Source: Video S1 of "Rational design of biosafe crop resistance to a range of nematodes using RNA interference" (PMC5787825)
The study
The authors design double-stranded RNA (dsRNA) molecules against genes conserved across plant-parasitic nematodes of banana, and test what they do to the nematodes by soaking, on carrot discs and in transgenic carrot hairy roots.

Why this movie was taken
It illustrates the locomotion assay. Nematodes were soaked for 24 h in 100 µg/mL dsRNA (with octopamine), then placed on 1% water agar and filmed under a stereomicroscope. Greyscale images, no fluorescent marker. Eight panels, each with one nematode chosen to represent the mean distance moved for its species and treatment. Left column: Radopholus similis; right column: Pratylenchus coffeae. Rows from top: gfp (non-targeting control), act-4 (376-bp dsRNA against an actin gene), act-4_t (truncated 112-bp version), pas4 (dsRNA against pas-4, a proteasome alpha subunit gene). The assay was recorded at four frames per second for 30 s; no clock is printed, and whether the movie plays in real time is not stated. Scale bars 500 µm.

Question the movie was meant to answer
How does each nematode species move across agar after each dsRNA treatment, compared with the gfp control?

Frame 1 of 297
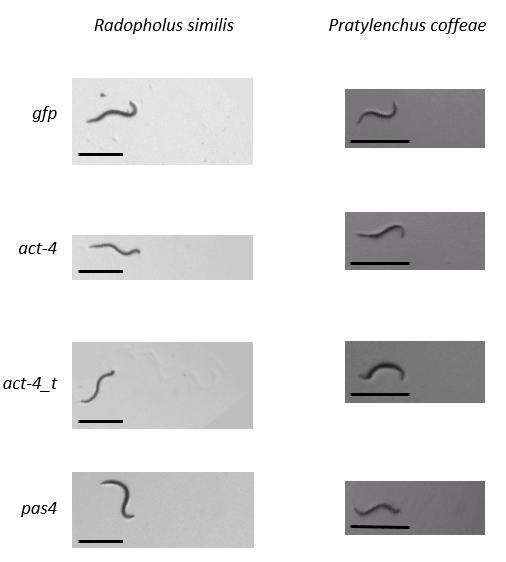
Each panel holds one migratory root-parasitic nematode, a pressurised tube of cuticle lined with longitudinal muscle and no circular muscle. In nematodes generally, motor neurons excite muscle on one side while the opposite side relaxes. The resulting dorsoventral bends travel along the body and push against the agar and its water film, driving the animal forward, usually while it lies on its side.

The experiment probes what that machinery needs. Octopamine is used to stimulate swallowing of the dsRNA, which the worm's RNAi pathway should cut into small RNAs that guide destruction of matching mRNA. Loss of act-4 could deplete actin, the thin filament that myosin pulls on. Loss of pas-4 could impair the proteasome, probably disturbing muscle and nerve more indirectly through failed protein turnover. The gfp dsRNA should have no nematode target, so it controls for soaking and dsRNA exposure.

All eight worms start bent rather than straight. Both gfp controls carry alternating bends with one end strongly hooked, as in an undulating worm, but act-4 worms also hold S-shaped curves, and the act-4_t P. coffeae is mostly one broad arc. A held posture cannot distinguish active contraction from a stalled body, so no locomotion defect can be judged yet.

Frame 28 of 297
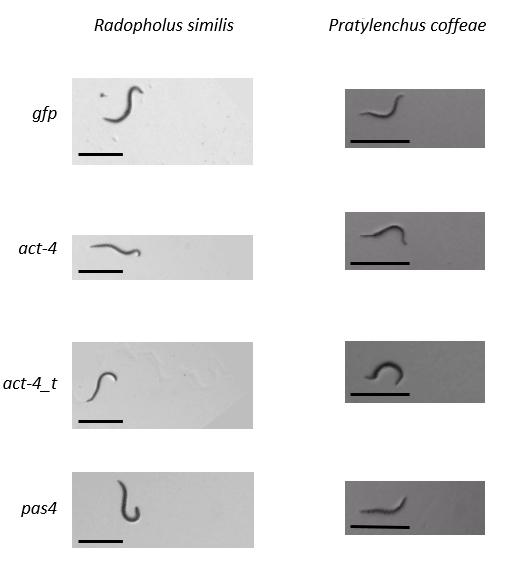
The R. similis control is crawling by passing bends backward along its body. Its leading end, probably the head, uncoils and then curls the opposite way, starting a new bend, while the earlier curve moves into the mid-body and the rear slides forward behind it. That needs muscle on opposite sides to contract and relax in turn.

The act-4 R. similis can still bend, but mainly tightens its leading tip while the rest holds its S-shape and the rear barely advances. In C. elegans, head bends are passed backward through stretch-sensitive motor circuits. Here the bend may fail to spread because actin-depleted body muscle generates too little force, though a pause would look the same.

The act-4_t R. similis also hooks its front, with a small advance. The pas4 R. similis slides around its curve about as readily as the control, so contraction is clearly preserved. All four P. coffeae reshape their bodies, but advance only slightly, control included, so no treatment effect is evident there yet.

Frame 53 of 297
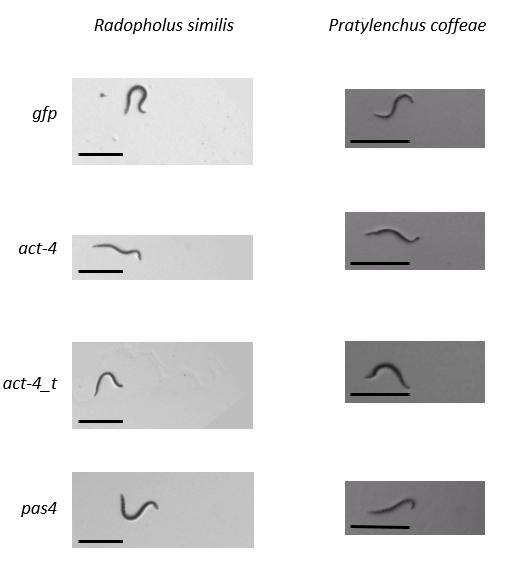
The R. similis control turns bending into steady travel. Its body threads around the arch, which stays almost fixed on the agar, so the wave moves back along the worm about as fast as the worm advances, with little slip. The rear follows the same path, straightening out of its old bend, while the front starts an opposite one.

The pas4 R. similis keeps a similar rhythm, uncoiling its front into a new counter-bend. The act-4_t worm also passes its bend backward, but its rear advances roughly half as far as the control's. The act-4 rear hardly moves, yet its front hook opens and the bend shifts slightly back, so transmission looks slow rather than blocked. Thin filaments evidently still work; partial actin loss, limiting force, is a plausible guess.

P. coffeae now begins to separate: the control's rear advances most, pas4 less and act-4 little, while act-4_t swings its front open around a nearly stationary rear. Pauses could still contribute.

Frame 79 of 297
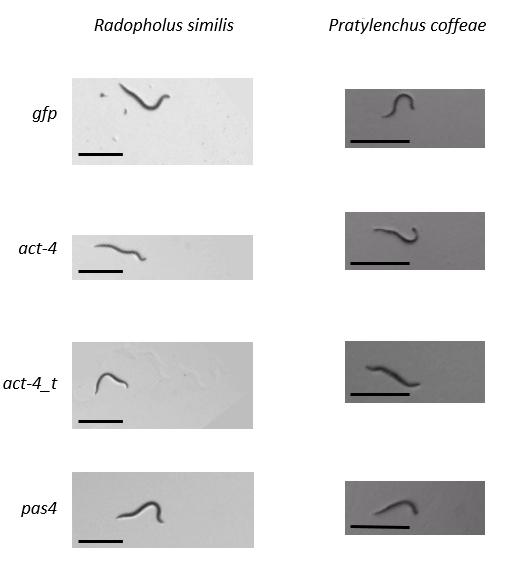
The *R. similis* control completes a large bend reversal. Its old arch passes out through the rear while the front threads through a new, opposite bend that stays nearly fixed on the agar, then curls back again. As the arch opens, the tail swings well off the body's path, so this wave ends partly in slip where the last one threaded cleanly. The pas4 worm passes its waves in the same way, with a similar tail swing and almost as fast, which argues against a gross failure of nerve or muscle.

Both actin-treated *R. similis* change slowly. The act-4 worm's front hook opens and its tip only begins to turn the other way, and act-4_t extends its front, but their tails barely move. Slowing across the whole body fits weak muscle output better than one blocked bend, although low motor drive could look alike.

In *P. coffeae*, the act-4 worm now curls a strong counter-bend and its rear advances about as far as the control's, so its deficit is not constant; pas4 is only slightly behind. The act-4_t worm flattens its arch by reaching forward while its rear swings sideways, unfolding more than it travels.

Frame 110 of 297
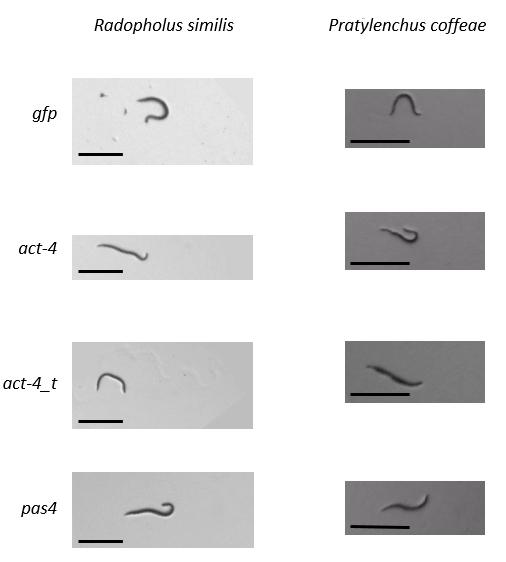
The *R. similis* control is now steering as well as crawling. Its front swings across to the opposite side and deepens that bend until the worm is a C with its head pointing back toward its tail, while the old bend flattens out and the rear follows closely in the body's track. One-sided contraction this deep and sustained shows that control muscle can fold the body strongly, but the turn will shorten its net displacement. The tip is already beginning to bend away again.

The pas4 *R. similis* also makes a full front reversal, ending in a hook, though its rear advances roughly half as far as the control's or less, so my "almost as fast" may not last. The act-4 worm flips only its tip and act-4_t bends its front down; both rears creep. Their head bends still alternate, so the motor rhythm persists, and weak propulsion in the body remains the likelier guess.

In *P. coffeae*, pas4 reverses its bend and nearly keeps pace with the control, while act-4 comes close, folding into a hairpin. Only act-4_t stays almost still, suggesting weakness or a pause.

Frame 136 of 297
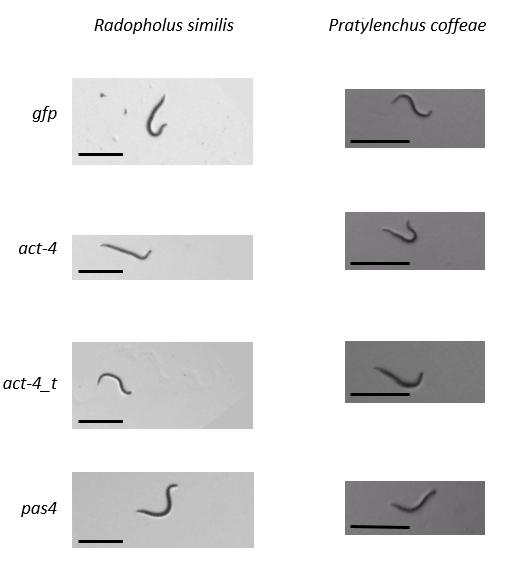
The R. similis control completes its turn by switching sides: muscle along the old C-shaped bend gives way while the front contracts the opposite way into a deep hook. The C opens abruptly midway through the interval, and the rear swings sideways rather than following the head's track, so part of this fast movement reorients the worm instead of advancing it.

The pas4 R. similis threads its body through a bend that stays nearly fixed, opening its hook into a new counter-bend with little slip. The act-4_t worm also forms an S, and its rear now advances clearly. Only act-4 creeps, its body straightening behind a small angled tip, which still fits weak propagation or low drive.

In P. coffeae, control and pas4 rears advance similarly. The act-4_t worm lifts its front and its rear follows, so its earlier stillness was probably partly a pause. The act-4 worm opens its hairpin but hardly advances, so its near-match with the control was temporary.

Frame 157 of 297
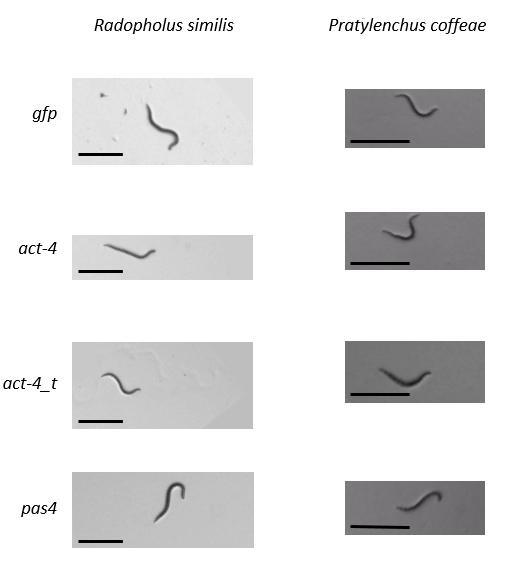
The *R. similis* control passes its deep hook backward: the front uncoils, reaches out and curls to the opposite side, so the worm becomes a shallow S heading away from its old C. The rear swings sideways as the old bend leaves it, again mixing turning with travel. The pas4 worm does not reverse its head in this time; it keeps contracting the same side, folding its front into a deep hook while its old rear bend straightens out with a similar sideways swing. Its rear moves as far as the control's although its head rhythm is slower.

The act-4 *R. similis* creeps around a bend that stays nearly fixed on the agar, while its tip begins to curl over. It moves slowly but slips little, so slow waves explain its crawl better than lost grip or failed transmission. Weak muscle or low motor drive could cause that. The act-4_t worm forms a fuller S and advances at an intermediate pace.

In *P. coffeae*, act-4_t now keeps up with the control and pas4 as its front turns over into a new bend, so its muscle can drive ordinary crawling for a time. The act-4 worm unfolds its front around an almost stationary rear.

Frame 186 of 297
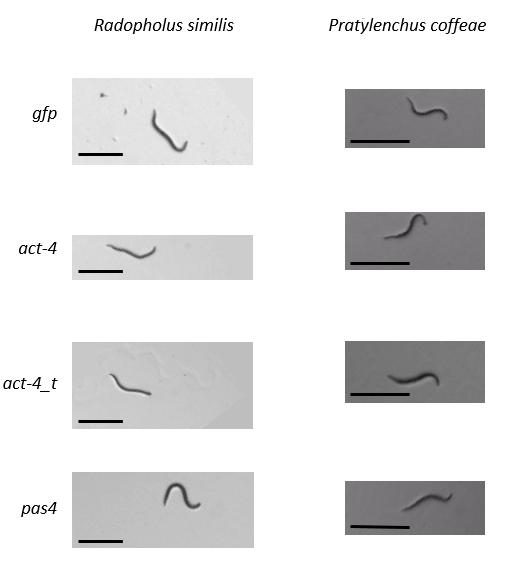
The R. similis control is launching another wave: its head sweeps from one side to a hook on the other, while the previous bend moves back and flattens. Its tail first follows, then swings sideways, so net progress is modest.

The pas4 R. similis gains about twice as much at the rear, threading through an arch nearly fixed on the agar while its head starts a counter-bend. Muscle and motor circuits are still doing full work, either because the proteasome was little depleted or because short-term crawling tolerates its loss. The act-4_t worm straightens out of its rear bend and now roughly matches the control, so its deficit is not constant. The act-4 worm merely tightens its front bend and creeps, as before.

In P. coffeae, act-4_t advances nearly like the control while forming a new front hook; pas4 reverses its front but advances its rear about half as far. The act-4 worm curls its front over, yet its rear mostly swings sideways: bending here yields little thrust, probably from weak force or poor coordination.

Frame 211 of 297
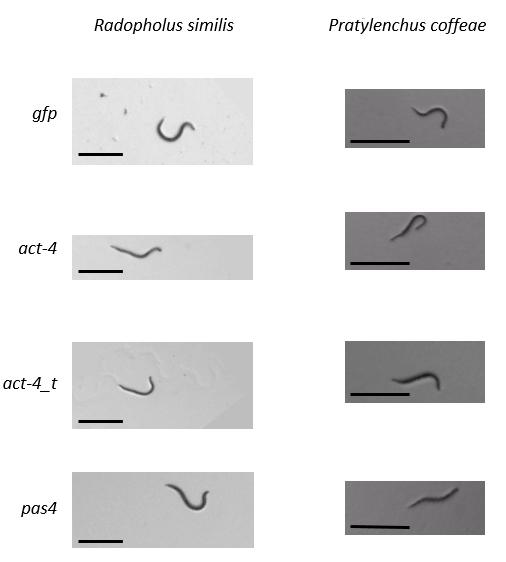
The *R. similis* control stacks one wave on the next. Muscle along one side first contracts over most of the body, deepening the head hook into a broad C, and the head then flips to the opposite side to start a new bend. While the C closes, the bend slips over the agar and the tail swings inward, so much of this strong contraction folds the worm instead of advancing it. The pas4 worm threads through a nearly fixed trough as its old arch opens, again moving its rear most.

The act-4_t worm curls its front strongly and its rear advances at least as far as the control's. The act-4 tip slowly curls over while its rear creeps about a third as far, so its slowness remains the most consistent difference.

In *P. coffeae*, the act-4 worm closes its hook into a hairpin, yet its rear follows about as far as pas4's. Its poor thrust earlier was therefore at least partly wave phase. The control's rear advances most, running down the curve its own body laid on the agar almost without slip: in clean threading, the tail's direction is set by the track and need not match the overall heading. The act-4_t worm deepens its hook with little advance.

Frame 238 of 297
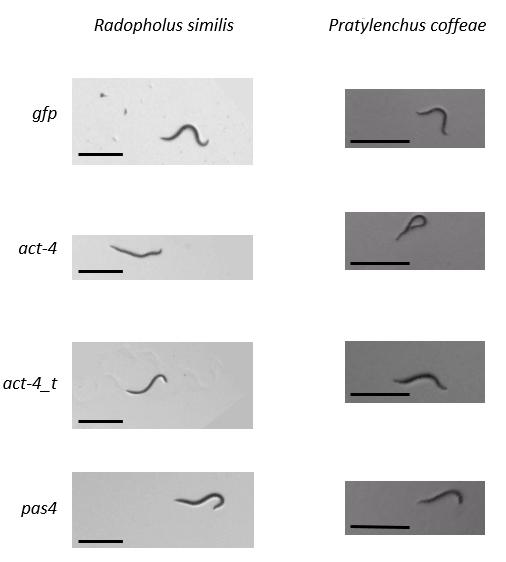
The *R. similis* control cashes in the bend it stored in its C. Its tail runs down the old curve early in the interval, then nearly stops while the head uncoils and reaches out with a new upward curl, the arch between them staying almost fixed on the agar. Folding was therefore partly a phase of propulsion, which my last note understated.

The pas4 worm flips its head into a hook as its old rear bend flattens, and its rear keeps pace. The act-4_t worm also reverses its head bend, but its rear gains roughly half as much. In act-4, the tip turns up while the mid-body flattens and the tail stays put; head switching survives but yields almost no thrust, still compatible with weak muscle or low drive.

In *P. coffeae*, pas4 advances its rear most as its head hooks over. The act-4 worm closes its hairpin into a loop, so its muscle can still bend it strongly, while act-4_t opens its hook around an almost stationary rear.

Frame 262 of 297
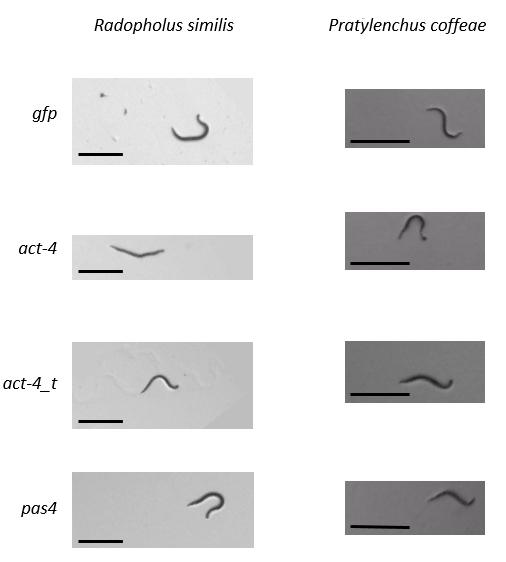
The *R. similis* control folds into a new turn and gains little ground while doing so. Its head curls back over itself while the old arch sinks sideways and flattens, and the tail swings across toward the inside of the turn, moving several times farther sideways than forward as the worm closes into a C. The bend is slipping on the agar. The act-4_t worm instead threads through an arch that stays fixed, its tail keeping to its track, and its head starts a counter-bend. Its rear moves as far as those of the control and pas4, and more of that is forward travel than in the control, so its lag in my last note was probably wave phase.

The act-4 *R. similis* only unhooks its tip and straightens into a shallow V, its tail stationary. Cuticle elasticity and internal pressure can straighten a relaxing worm, so this needs little muscle force, and no strong counter-bend follows. Weak force and low drive both remain possible.

In *P. coffeae*, control and pas4 form counter-bends and advance equally, and act-4_t about half as far. The act-4 worm opens its loop and swings its head outward, but its rear hardly moves: bending again yields little travel.

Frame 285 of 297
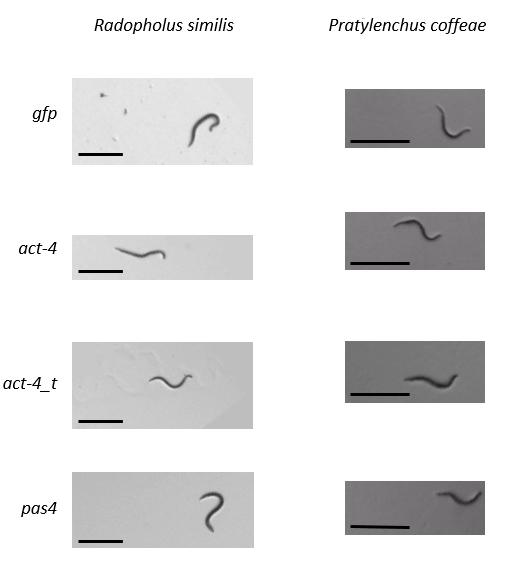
The *R. similis* control empties its C-shaped bend through the rear while building the opposite one. Its head uncoils, reaches out and hooks over as the tail stays almost put; then the C opens quickly, the tail swings sideways, and only late does the rear move forward. Part of that rear displacement is therefore turning rather than thrust.

The pas4 worm follows an almost fixed arch and its head straightens into a counter-bend, while act-4_t passes its arch backward and forms a new trough; both rears advance about equally. The act-4 tip now hooks over actively, and the body behind it slides forward in its own track after a near-standstill. This is its largest gain in any interval so far, yet still less than half that of the other treated worms. A worm that pauses and then resumes without slipping fits low motor drive at least as well as weak muscle.

In *P. coffeae*, control and pas4 again match, with act-4_t about half as far. The act-4 worm unfolds into an S: its head reaches forward, but its rear swings outward and slightly back, a reshaping with slip.

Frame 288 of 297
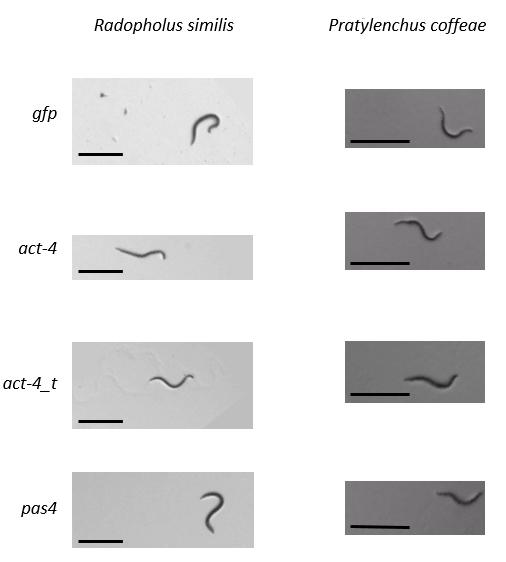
The *R. similis* control is now turning its stored bend into travel: its tail moves forward, mostly along the old track, while the head curls further inward and the arch between them stays almost fixed on the agar. The sideways tail swing of my last note is much smaller, so the worm alternates between slipping and gripping within one wave cycle. The *P. coffeae* control advances both ends around a nearly stationary trough.

The act-4_t *R. similis* edges forward and begins to turn its tip over. The act-4 worm slightly deepens its front hook while its tail barely moves, again bending at the head with little travel. The act-4 *P. coffeae* shifts its rear mostly sideways. The pas4 *P. coffeae* pushes its head forward as far as the control does, with its rear nearly still, and the pas4 *R. similis* creeps. So short a stretch cannot reveal a defect. The act-4_t *P. coffeae* does not change at all because its recording has already run out, so its stillness here says nothing about the worm.

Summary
A migratory nematode crawls when muscle contracts on one side and relaxes on the other, starting bends near the front and passing them backward against agar. The movie prints no clock, but each panel holds about 120 distinct images, which matches 30 s at four per second, so frames 7 to 288 cover roughly 30 s. Worms are frozen before and after; the act-4_t *P. coffeae* recording ends at frame 282.

The *R. similis* gfp control reverses its head bend about every 3 s (a 6.5 s cycle) throughout, mixing threading through nearly fixed arches with slips and turns. The pas4 worm cycles more slowly, about 9 s, but slips about half as much and travels as far. The act-4_t worm lags early, then speeds up: about 0.24 mm by frame 147 and 0.62 mm after. In the act-4 worm, bends take about 8 s to pass from the front to near mid-body, against about 2 s in the control. It creeps in its own track and almost stops from about frame 210 to 258.

In *P. coffeae*, control and pas4 cover similar ground differently: the control with deep, slow waves (about 14 s) and almost no slip, pas4 with shallower waves about every 9 s. The act-4_t worm alternates advances with near-stationary spells. The act-4 worm bends deeply, closing into a loop by frame 238, but much of its motion is sideways. In *C. elegans*, ACT-4 is a muscle-specific actin that enters sarcomeres (PMC6446495), so weakened muscle is a plausible cause, but the movie measures neither actin nor force.

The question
Partly answered. Between frames 1 and 288, mid-body displacement in *R. similis* was 1.0 mm for the control, 1.05 mm for pas4, 0.86 mm for act-4_t and 0.32 mm for act-4. In *P. coffeae* it was 0.62 mm (control), 0.73 mm (pas4), 0.42 mm (act-4_t) and 0.31 mm (act-4). In body lengths this is 1.4, 1.4, 1.5 and 0.5, then 1.3, 1.6, 0.8 and 0.6. So the act-4 worm is slower in both species and pas4 shows no deficit in distance. The truncated version is slower in *P. coffeae*, but the *R. similis* worm's small shortfall disappears once its shorter body is allowed for. Frames 79, 157 and 238 show these differences building.

Each panel holds one worm chosen to match its group mean, so the movie illustrates the averages but cannot show variation, significance or knockdown. Net distance also understates the path of turning worms: the *R. similis* control's mid-body travelled about 1.35 mm.

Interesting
1. The act-4 *R. similis* keeps switching its tip while its body stays shallow (frames 157, 238, 288). Its head bends are about two thirds as strong as the control's, its mid-body bends less than half. Head muscle or its motor circuit may be less affected than body muscle, or motor drive may be low everywhere. I am confident of the pattern, not the cause. Tracking curvature along many worms, staining thin filaments with phalloidin and stimulating crawling by touch would separate low force from low drive.

2. Equally slow act-4 worms fail differently. The *R. similis* worm hardly slips and is limited by slow, shallow waves. The *P. coffeae* worm bends deeply, even into a loop (238), but slips sideways about half as much as it advances, against a tenth in its control. Bend timing or grip may fail before bending strength does. Confidence is moderate for this worm and low for the species. Wave speed, slip and act-4 transcript levels could be compared across both species.

3. The act-4_t *R. similis* is the shortest of its column, about 0.58 mm against 0.64 to 0.74 mm, and one of the thinnest. It could be a male, a juvenile or a small female. In this species males have weak stylets and do not feed (PMC6472380), and their lengths overlap those of females (PMC4205733), so a male might swallow little dsRNA. That would be another reason for a mild effect. Confidence is low. Sexing and staging filmed worms would test this.

